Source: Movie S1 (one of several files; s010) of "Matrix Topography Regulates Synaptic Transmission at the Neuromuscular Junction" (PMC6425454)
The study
The authors grow mouse myotubes, from primary or C2C12 myoblasts, on Matrigel-coated poly(urethane acrylate) substrates that are flat or have grooves 200 or 1600 nm wide. Neurospheres of mouse cortical neural stem cells are plated on the myotubes and cocultured for about 7 days; controls have no neural stem cells. They test whether substrate topography affects the nerve-muscle interface.

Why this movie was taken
It belongs to the functional test, in which cultures are filmed while glutamate (excitatory neurotransmitter) or curare (acetylcholine receptor blocker) is applied. It is a single transmitted-light view from an inverted microscope, without fluorescent markers; the black border is not sample. The substrate is probably grooved. File order tentatively suggests C2C12 coculture, 1600 nm grooves and glutamate, but cell type, groove width, drug and presence of neural cells are unconfirmed. Acquisition was at 30 fps; the time of drug addition, playback speed and scale are not given.

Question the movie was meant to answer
Do the myotubes move or contract, where, and does this change during the recording?

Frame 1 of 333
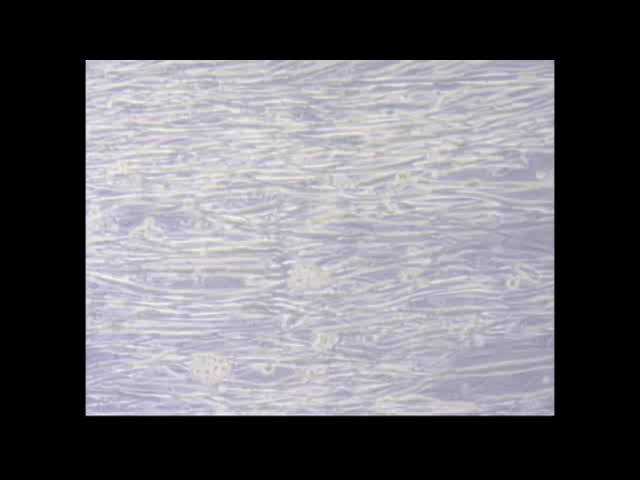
The culture is a sheet of mouse muscle cells in which myoblasts have aligned and, judging by the long, slender, parallel profiles, many have fused into myotubes. Nearly all share one axis, with slight fanning and a few cell-poor gaps, as expected if grooves guide adhesions and cytoskeleton, although the grooves themselves are not resolved. Round, refractile cells sit singly and in two compact clusters among the myotubes; these could be neurosphere remnants, unfused myoblasts or dying cells, and without markers I cannot tell.

In a working neuromuscular unit, glutamate depolarises neurons, which release acetylcholine onto receptors on the myotube. The muscle membrane then fires, calcium leaves the sarcoplasmic reticulum, and actomyosin shortens the cell along its length. Curare blocks the acetylcholine step. Myotubes in culture can also twitch spontaneously, so movement alone would not prove innervation. The test is whether shortening appears, speeds up or stops after a drug, and whether neighbours move together or separately.

At this moment the myotubes look attached, extended and largely intact, with no obvious widespread rounding or detachment. A single frame cannot show whether they are resting or in mid-twitch, so this one serves as the positional reference for later displacement.

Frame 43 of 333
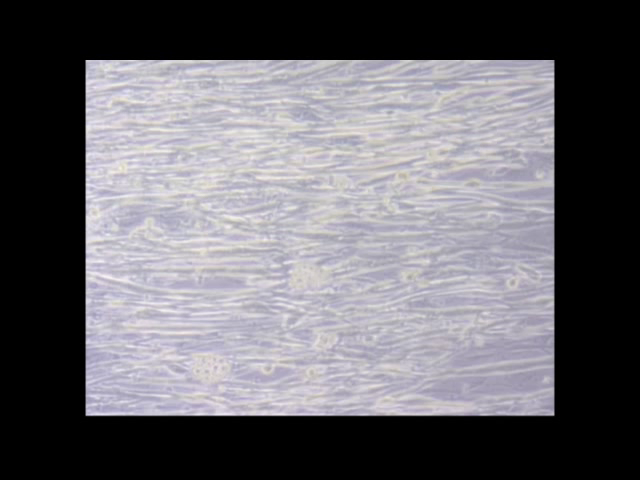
Individual myotubes are already twitching, while most of the sheet stays at rest. At about 0.8 s, if playback matches the 30 fps acquisition, the rounded end of one myotube, which faces a cell-poor gap just above the oval body, is drawn back along the shared axis by about a fifth of its own profile length. It is held for about 0.4 s and released. The oval body and the round cell in the gap do not move with it, so this is local pull by muscle and not dish movement.

As that end relaxes, a long oblique strand of myotubes above the branched refractile cell's pocket shifts for one new image, about 0.2 s, and returns. A few fanned fibres at the far edge also step sideways and are still displaced now. The bundle below the long curved myotube gives smaller tugs.

These pull-and-release movements imply calcium release and cross-bridge cycling in a few cells. Their separate timing suggests separate excitation, and firm adhesion probably keeps each twitch local. Whether nerve input or spontaneous firing drives them cannot be told, and no drug effect can be read yet.

The clusters now resolve into packed small round cells, which fits neurosphere remnants but does not identify them.

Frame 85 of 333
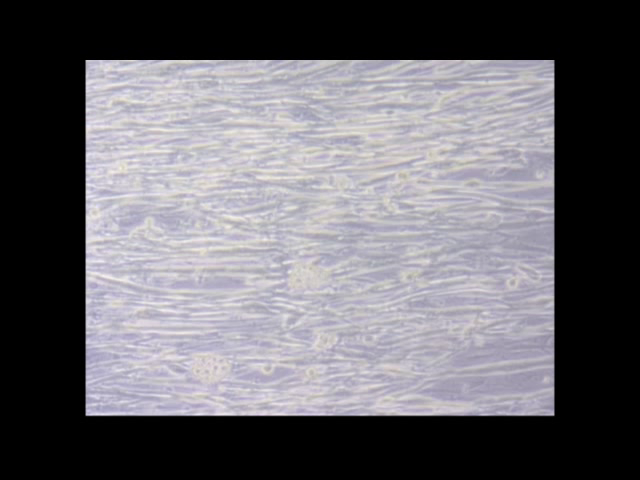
The long oblique strand of myotubes now contracts clearly, twice, and is displaced at this moment. From about 1.6 s, if playback matches acquisition, its two ends move toward each other along the shared axis, each by roughly a third of a myotube width, and the segment between them bows sideways. This convergence is what shortening should produce, and drift cannot. The first contraction peaks at about 1.8 s and is mostly released by 2.0 s. The second builds from about 2.6 s and is still held.

The strand spans most of the sheet, and its parts move together, so it is probably one long syncytium or several tightly joined myotubes sharing excitation. It does not slacken fully between contractions, which suggests leftover tension. The fanned fibres at the far edge relax early in the interval, and the myotube end facing the gap stays at rest, so the active sites keep separate timing.

Between about 2.4 and 2.6 s a small dark profile on the edge of the central cluster shortens abruptly and does not recover. Without recoil it is not clearly a twitch; a loosely attached cell or fibre end could have shifted.

The clusters otherwise stay in place. The sheet can therefore contract, but nerve drive and drug state remain untested.

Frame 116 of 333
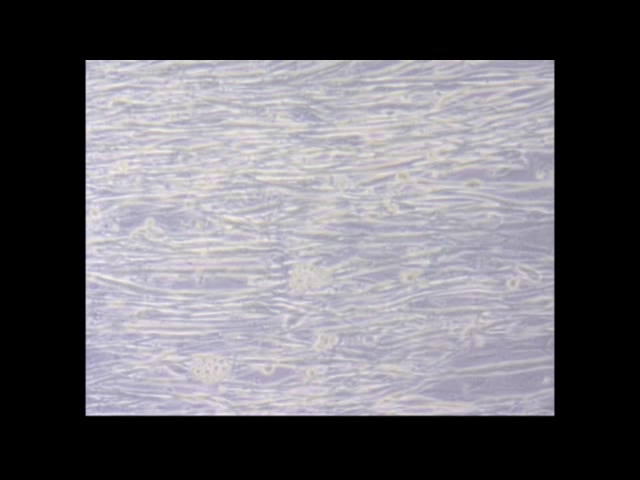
The oblique strand finishes its second contraction and relaxes more completely than before. It stays shortened until about 3.2 s, if playback matches acquisition, eases, and by about 3.4 s its ends and bowed middle have returned past their earlier half-relaxed position. A hold of roughly 0.4 s with gradual release suggests fused or repeated activation more than a single twitch, probably followed by calcium reuptake and elastic recoil. The bundle below the long curved myotube makes one small sideways tug near 3.0 s.

The strand, the myotube end facing the gap and the fanned edge fibres then all rest. At about 3.8 s the entire sheet jumps obliquely to its axis by about a tenth of a myotube width within one image. All regions move alike, so the dish, stage or medium was probably disturbed. That could mark drug addition, but nothing in the frames confirms it. The bundle below the long curved myotube is displaced slightly beyond this shared jump, so a weak local tug may coincide with it.

The strand had already fallen silent before the jump, so its rest cannot be credited to whatever caused it.

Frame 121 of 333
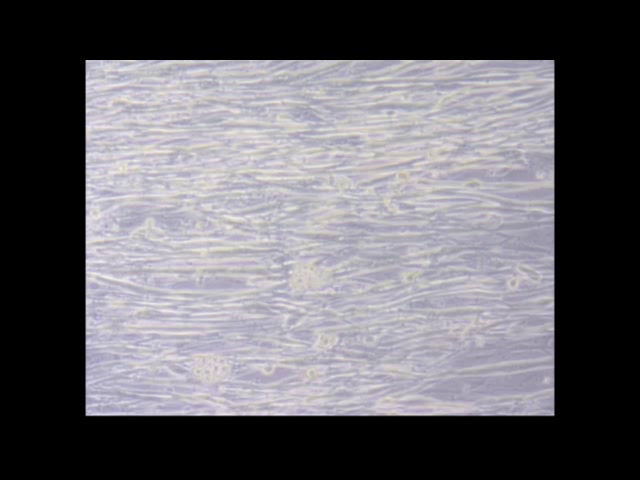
The active myotubes rest over this short step, about 0.17 s if playback matches acquisition, which contains only one new image. The oblique strand stays slack, the rounded myotube end facing the cell-poor gap stays extended, and the oval body and forked junction keep their spacing. The bundle below the long curved myotube slips back from the slight sideways displacement it had when the sheet jumped, as a weakly pulled bundle would on relaxing.

With one new image, the step can show a contraction being held but not its rise and fall, and a shorter twitch could fall between images. The resting sites are the same ones that shortened visibly earlier, so their stillness is meaningful: calcium there is probably near resting level. A pause between spontaneous bouts and an early drug effect both remain possible.

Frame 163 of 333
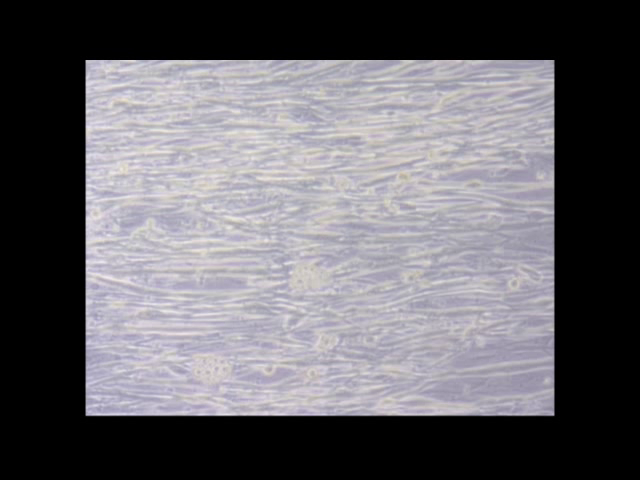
The strongly active myotubes stay silent for another 1.4 s or so, if playback matches acquisition. The oblique strand, which shortened repeatedly in the first three seconds, has now been slack for about 2 s, and the myotube end facing the gap and the fanned edge fibres rest too. Their calcium is probably near resting level.

The sheet is not wholly still. Late in the interval the capsule-shaped profile and the round cell beside it slide slightly along the shared axis while the curved bundle next to them keeps its bow. Myotubes between these cells and the central cluster shift sideways at about the same time. That local strain could be a weak contraction, or release of steady tension, in a strand linking the two places. The bundle below the long curved myotube also makes small movements.

The whole sheet has meanwhile begun a slow drift oblique to its axis, keeping all spacings, which fits a moving dish or medium. The silence of the strong sites followed an earlier contraction and started before the sheet jumped, so a natural pause and a drug effect cannot be separated.

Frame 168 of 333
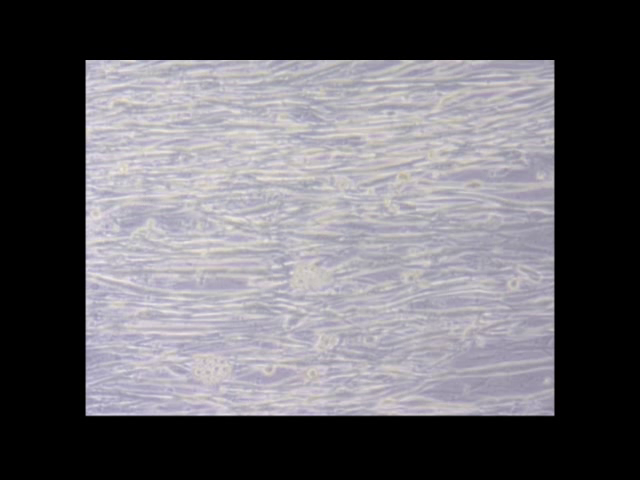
The capsule-shaped profile and the round cell beside it snap back along the shared axis over this short step, about 0.17 s if playback matches acquisition. The myotubes between them and the central cluster shift sideways in the same new image, while the curved bundle alongside keeps its bow. Cells that travel out and back together without the rest of the sheet are being moved by local force. A strand joining them probably tightened again, or a brief pull from beyond them ended; the return alone cannot say which.

The movement is small, less than a tenth of the round cell's width, far weaker than the earlier shortening of the oblique strand. That strand, the myotube end facing the gap and the branched refractile cell in its pocket stay at rest. Muscle activity here is therefore weak and confined to one part of the sheet, and its cause, nerve-driven or spontaneous, is open.

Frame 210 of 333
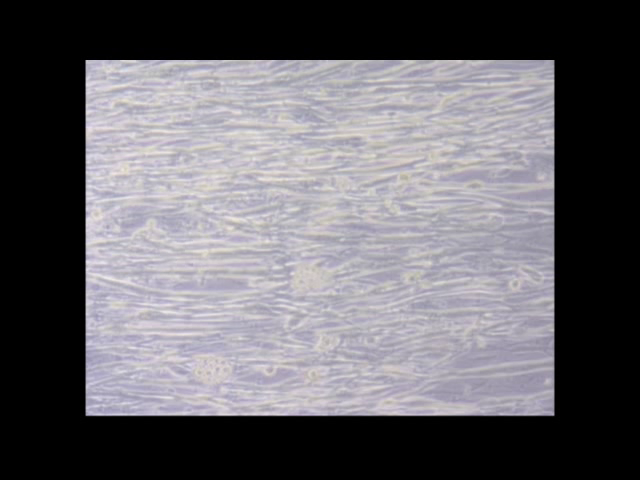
The oblique strand contracts again after about 3 s of rest. At about 6.5 s, if playback matches acquisition, its ends draw together along the shared axis and the middle bows sideways; the pull grows slightly over two images, lasts about 0.4 s, and is mostly released now. The same stretch of muscle moves in the same pattern as in the first seconds, so excitation and calcium handling survived the pause. Any block of the muscle receptors, if a drug is present, was not complete and lasting, unless this strand fires without nerve input.

The capsule-shaped profile and its round cell move out along the axis a second time, from about 5.9 s, and are still partly displaced. They began before the strand contracted, so the two sites are probably excited separately. The myotube end facing the gap and the fanned edge fibres remain at rest.

The whole sheet continues its steady oblique drift, which keeps spacing and is distinct from these local, reversible shifts.

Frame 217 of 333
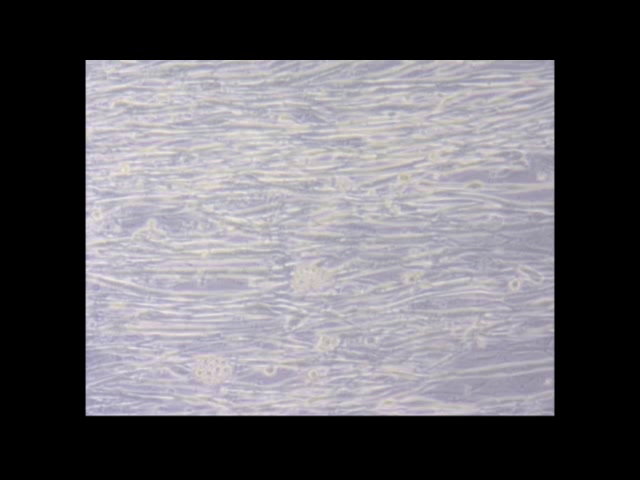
The oblique strand has contracted again, strongly, only about 0.2 s after relaxing. In the single new image of this step its part above the branched refractile cell's pocket slides along the shared axis by up to about half a myotube width. The far part moves the opposite way, and the segment between bows sideways. The branched cell and the oval body do not move, so the force stays within the strand.

A second contraction so soon suggests a burst of muscle action potentials, with calcium released again before the strand had fully slackened. Shared firing along most of its length points to one long myotube or coupled neighbours, and repeated nerve input or spontaneous firing could each pace it.

The capsule-shaped profile and its round cell come back toward rest in the same image, and the myotube end facing the gap is just beginning to be drawn in. These coincidences may be chance, because these sites have not kept time with the strand before.

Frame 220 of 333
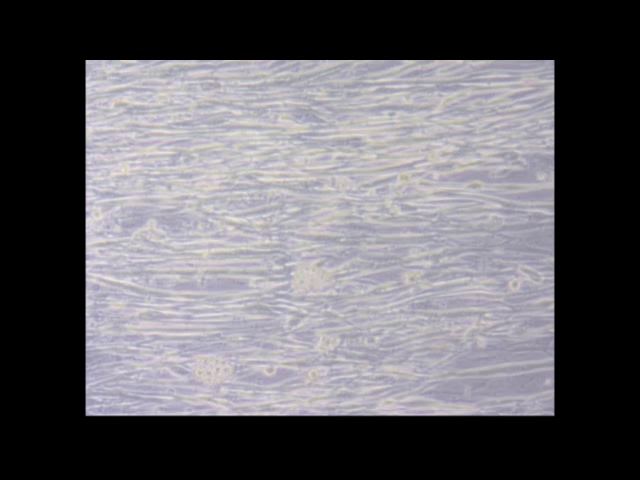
One muscle site relaxes as another contracts within this very short step, about 0.1 s if playback matches acquisition. The oblique strand lets go: its ends move apart and its bowed middle recoils most of the way in a single new image. In that same image the rounded myotube end facing the cell-poor gap is pulled back along the shared axis by about a fifth of its own profile length, as it was in the first second, while the oval body below and the round cell in the gap stay put.

The opposite phases show that these myotubes are not contracting as one sheet. Each probably fires on its own, although the strand's release could also slightly change the load on its neighbours. The pull on the myotube end follows its own axis and is larger than the strand's movement, so active shortening of that myotube is the simpler reading.

The branched refractile cell and the long curved myotube below it keep their spacing, as most of the sheet does. Separate timing is compatible with separate nerve contacts and equally with spontaneous firing.

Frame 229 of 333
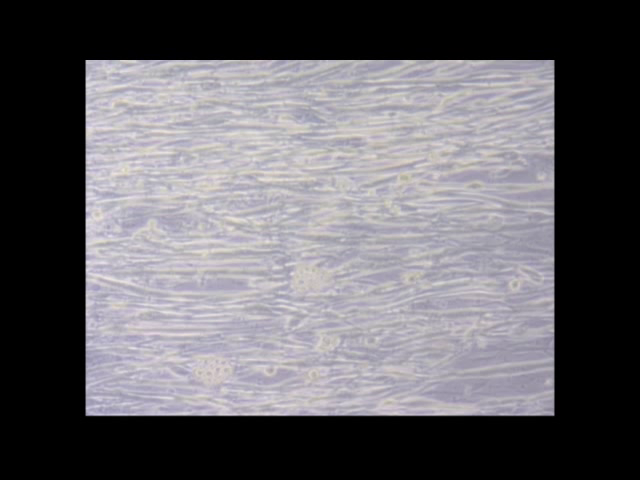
The myotube end facing the cell-poor gap stays drawn in through this 0.3 s, if playback matches acquisition. The one new image shows no slackening, so its shortening is being held and is not a very brief twitch. A hold of this length suggests that calcium stays raised through repeated firing, or that cross-bridges release slowly. The round cell in the gap and the oval body beneath it remain in place, which confines the force to that myotube and its closest attachments.

The oblique strand rests, not quite fully slack. The myotubes between the central cluster and the capsule-shaped profile shift slightly sideways, a small movement that could be weak muscle pull. The long curved myotube and the branched refractile cell above it keep their spacing.

Sustained activity in one myotube beside resting neighbours again points to cell-by-cell excitation; whether nerves supply it is unresolved.

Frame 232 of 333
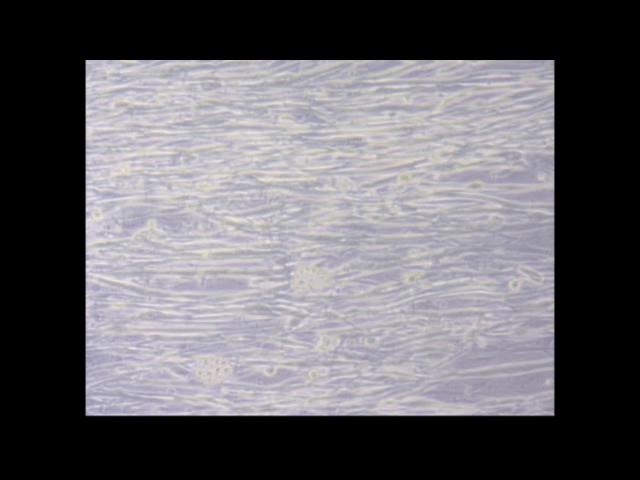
The oblique strand contracts again just as the myotube end facing the gap begins to relax. In the one new image of this step, about 0.1 s if playback matches acquisition, the drawn-in end slides back toward the gap by about half the distance it had been pulled. The strand's ends meanwhile converge and its middle bows, nearly as far as in its previous contraction, though its part above the pocket moves less.

The oval body just below the relaxing end moves no more than the measurement noise, and neither does the round cell in the gap. The local movement therefore belongs to the neighbouring myotube and not to the fibre that carries the oval body.

Partial return in one step fits falling calcium and elastic recoil of the stretched attachments. The strand has now shortened three times in little over a second, a faster pace than early in the recording. That may reflect a burst, and by itself does not separate a nerve-driven response from spontaneous firing.

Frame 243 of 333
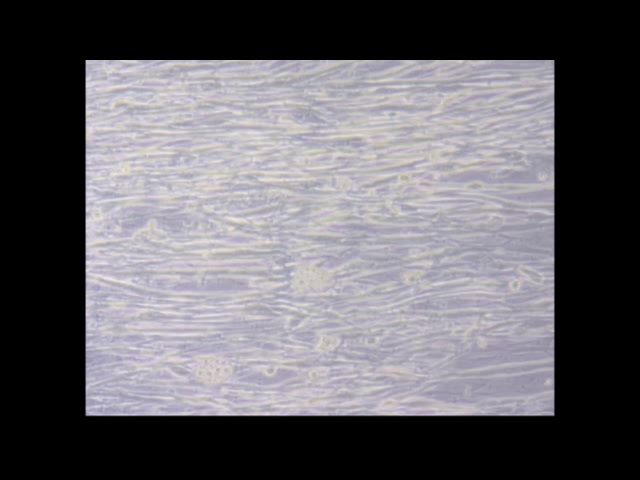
Both active muscle sites relax and a third takes over during this 0.37 s, if playback matches acquisition. In the single new image the oblique strand's ends move apart and its bow flattens, so its latest contraction lasted about 0.2 s. The myotube end facing the gap continues back toward its resting place, more slowly, with a small offset left. Slow recovery after a long hold fits gradual calcium reuptake and recoil of stretched attachments.

The fanned fibres at the far edge of the sheet step sideways in that same image, for the first clear time since the opening seconds. They move as a short, narrow group while their neighbours stay still, so a local contraction is likely.

The oval body and the curved bundle hold their places. The pattern remains a handful of separate contractile sites in a largely resting sheet, and a common trigger is not needed to explain it.

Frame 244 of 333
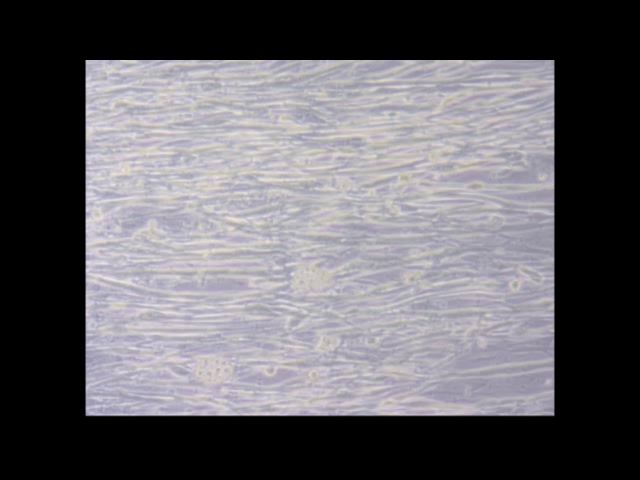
The fanned fibres at the far edge relax most of the way across this single-frame step, about 0.03 s in the file. A new image happens to arrive here; images change only about every 0.2 s, so the true relaxation could have taken up to that long. Sideways shift and return within about two images fits a short twitch.

The oblique strand stays slack, and the myotube end facing the gap keeps the small offset left from its contraction, probably waiting on slow recoil. The curved bundle, the capsule-shaped profile and the round cell beside it do not move with the edge fibres, which again makes the event local. Nothing in this step bears on drug state or innervation.

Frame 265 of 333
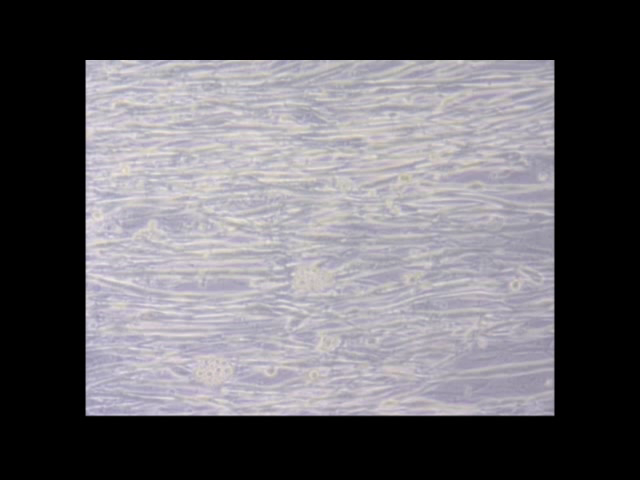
Two of the separate muscle sites fire again during this 0.7 s, if playback matches acquisition, while the oblique strand stays slack. The fanned edge fibres step sideways at about 8.5 s and return about 0.2 s later. The myotube end facing the gap first finishes relaxing, then is drawn in again at about 8.7 s, to a little over half its previous extent, and is still held. The oval body below it stays put.

In the image where that end is pulled, the bundle below the long curved myotube and the myotubes between the central cluster and the capsule-shaped profile also shift slightly sideways. The distance between these places makes direct mechanical pull unlikely, so separate weak contractions, or a shared input to a few myotubes, are both possible; one coincidence cannot decide.

Each site returns to the same resting shape between events, so attachments hold and recoil elastically. The sheet's oblique drift continues underneath and moves all cells alike.

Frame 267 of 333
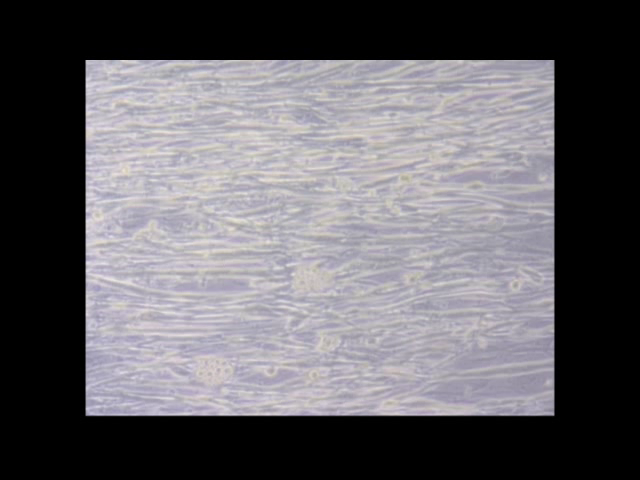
The myotube end facing the cell-poor gap relaxes over this two-frame step, sliding most of the way back along the shared axis in one new image. Its pull lasted only about 0.2 s, half as long as its earlier held contraction, so the same myotube can give both short and prolonged shortenings. That probably reflects how many times its membrane fired, although the coarse sampling could hide part of the course.

The bundle below the long curved myotube and the myotubes between the central cluster and the capsule-shaped profile return sideways in the same image, after shifting with it. Matching onset and release make a shared trigger somewhat more plausible, without showing what it was. The oblique strand and the branched refractile cell stay still.

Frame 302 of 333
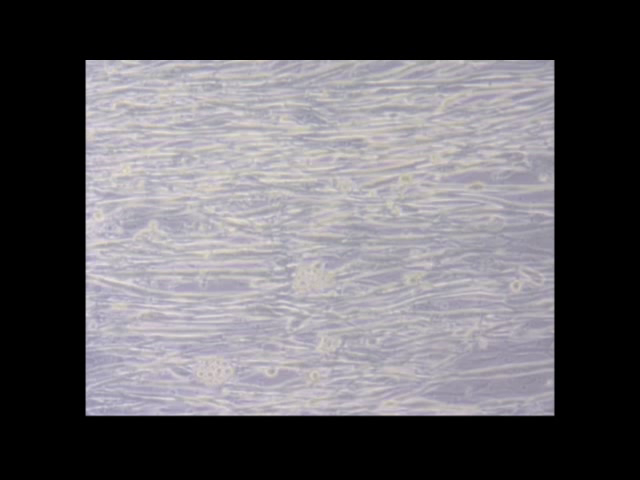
The oblique strand contracts again after about 2 s of rest and is still partly shortened now. At about 9.8 s, if playback matches acquisition, its ends converge and its middle bows; the part above the pocket has since eased while the bowed segment holds. Uneven release along the strand suggests that it is made of more than one contractile unit, or that its attachments recoil unequally.

The fanned edge fibres shift at about 9.4 s, hold for about 0.4 s, relax as the strand contracts, and have just shifted again. The myotube end facing the gap has finished relaxing and rests. The sites thus alternate more than they coincide, as separately excited myotubes would.

The small dark profile on the central cluster's edge changes shape several times, and a bright spot now divides it. This could be a loosely held cell rolling or being tugged by fibres beside the cluster; it does not show neural activity.

The branched refractile cell and the round cells keep their spacing as the whole sheet drifts obliquely.

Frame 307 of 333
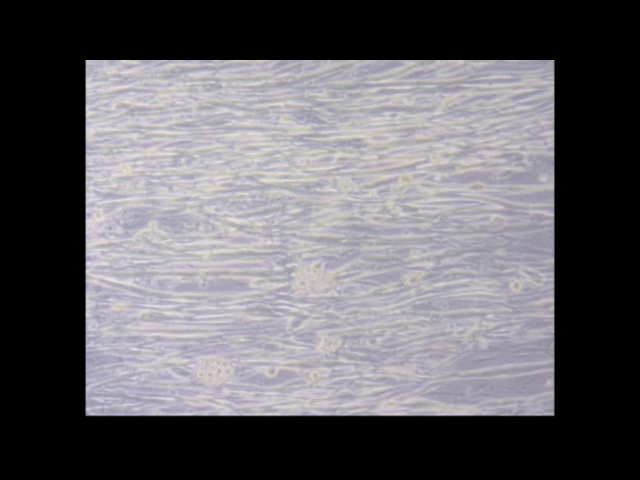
Two muscle sites relax together in the one new image of this short step, about 0.17 s if playback matches acquisition. The fanned edge fibres return fully from their sideways shift, and the oblique strand eases to about half its displacement, with its ends still slightly drawn together. The strand's slow return after a hold of about 0.4 s contrasts with its quick recoil at about 7.3 s, so calcium or cross-bridge release probably falls more gradually this time.

The branched refractile cell, the round cells around its pocket and the myotubes bordering it do not share these movements. The myotube end facing the gap also rests. Relaxing at the same moment does not prove a common drive, because the two sites began at different times.

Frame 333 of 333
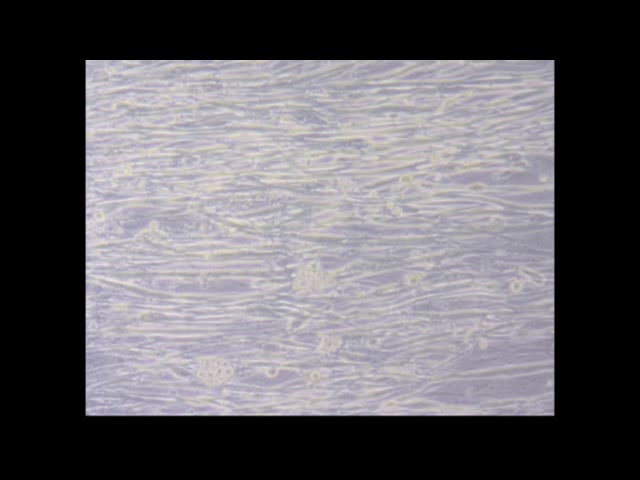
The muscle ends the recording active, about 11 s in if playback matches acquisition. The oblique strand never slackens fully after its last pull; it tightens again from about 10.6 s, reaches a strong contraction near 10.8 s, and is now partly released. The myotube end facing the cell-poor gap is drawn in along the shared axis at about 11 s and is still held as the movie stops. The small profile on the central cluster's edge also keeps changing shape, while both clusters, the oval body and most myotubes hold their places.

A few sites therefore contract repeatedly, with their own timing, and pull only on themselves and nearby fibres. Their contractile machinery, calcium release and relaxation evidently work, at least well enough to move adhered cells. Activity that persists to the end argues against a complete, lasting block of all contraction. If glutamate was added, it could have contributed to the activity of the last seconds; spontaneous bouts fit as well. Separating these would need the drug timing, an untreated recording of the same field and an acetylcholine receptor block.

The sheet's slow oblique drift since the jump at about 3.8 s continues, and local movements stand out from it because they reverse.

